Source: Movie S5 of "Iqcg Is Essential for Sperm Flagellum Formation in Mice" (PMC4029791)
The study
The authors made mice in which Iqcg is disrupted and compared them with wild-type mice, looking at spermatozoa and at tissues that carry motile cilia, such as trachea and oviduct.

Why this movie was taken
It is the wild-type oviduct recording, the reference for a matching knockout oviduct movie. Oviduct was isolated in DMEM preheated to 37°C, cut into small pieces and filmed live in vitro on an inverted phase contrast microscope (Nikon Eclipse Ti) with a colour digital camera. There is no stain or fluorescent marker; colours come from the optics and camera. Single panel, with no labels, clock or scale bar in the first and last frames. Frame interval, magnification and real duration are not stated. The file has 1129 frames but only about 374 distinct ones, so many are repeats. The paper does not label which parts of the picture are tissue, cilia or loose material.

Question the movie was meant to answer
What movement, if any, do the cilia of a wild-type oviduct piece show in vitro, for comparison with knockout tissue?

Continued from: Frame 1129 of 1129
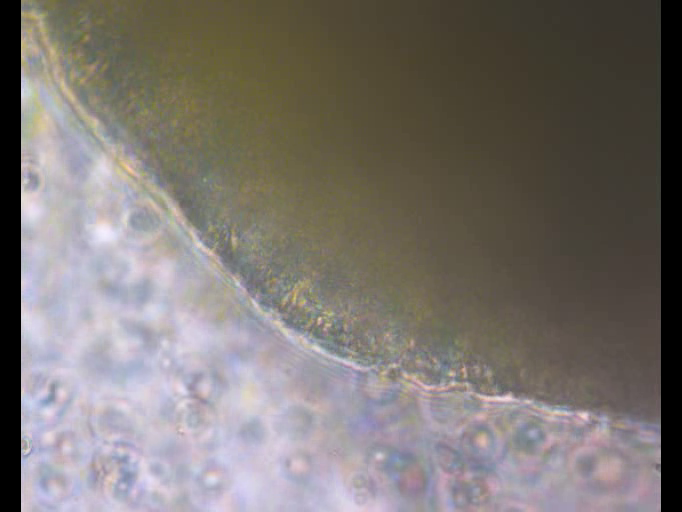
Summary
The oviduct lining moves fluid with multiciliated cells: dynein slides the axoneme's microtubule doublets, and linkages between them turn sliding into bending. In this movie the explant stayed still, without visible contraction, but its margin shimmered from picture to picture in every interval, most along the wavy stretch and bend. Loose cells travelled past in one persistent direction. Real time is unknown, so times are frame numbers. Shimmer and drift were both present by frame 55. From frames 109 to 328, cells near the margin generally outpaced those farther out, which favours drive from the tissue over uniform drift. By frame 484 the fast layer seemed several cells thick, and at frames 565–637 bodies against the margin moved fastest, about twice as fast as the cell just outside. Some cells were also drawn toward the tissue, most clearly at frame 709. Past the bend the current fanned outward from the first interval on, while upstream it leaned weakly inward. At frame 1129 one cell still followed the margin past the bend, so outflow was not universal. Speeds varied, probably with local drive and depth.

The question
Yes, in part. The wild-type piece shows two kinds of movement: continuous fine shimmer at its edge, and sustained one-way transport beside it, best seen across frames 55–328, 406–637 and 1075–1129. The shimmer is far stronger than whole-tissue jitter or changes in the medium could give, and it is unrelated between successive pictures, as expected of fast beating seen by a slow camera. Mouse oviduct cilia beat at about 23 Hz in other work (PMC2887877). Active cilia are therefore very likely, although settling or circulation in the dish could add to the drift. I never resolved a single stroke, so I cannot give beat frequency, waveform or the fraction of active cells. For comparison, the matching knockout oviduct movie also flickers along its margin, so shimmer alone does not separate the genotypes. Frame timing, contrast, explant shape and loose-cell density would have to be matched before comparing strength or transport.

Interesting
First, the strongest shimmer lies between the weak inflow upstream and the outflow past the bend. A local ciliated patch may therefore drive a recirculating current. I am fairly sure of the outflow, less of the inflow and the cause, because the explant's curve could also spread the flow. Bead tracking in three dimensions, before and after stopping the cilia, would test it.

Second, a round body by the wavy margin stayed nearly fixed from about frame 55 to the end, often defocused, while others passed. One cell slid past it into the margin by frame 265, and the next slowed there. It may be a cell held by mucus or adhesion, or an epithelial bleb. Attachment is fairly likely, its identity unknown. Membrane and mucin staining, with focal stacks, could distinguish these.

Third, transport along the margin was uneven: around frame 949 a granule ran about three times as far as a larger cell near the edge. Ciliated cells may be patchily distributed or active, as the uneven shimmer also suggests. Confidence is moderate for the patchy shimmer and low for the cause, because depth could explain the speeds. High-speed imaging followed by acetylated-tubulin staining of the same piece would test it.

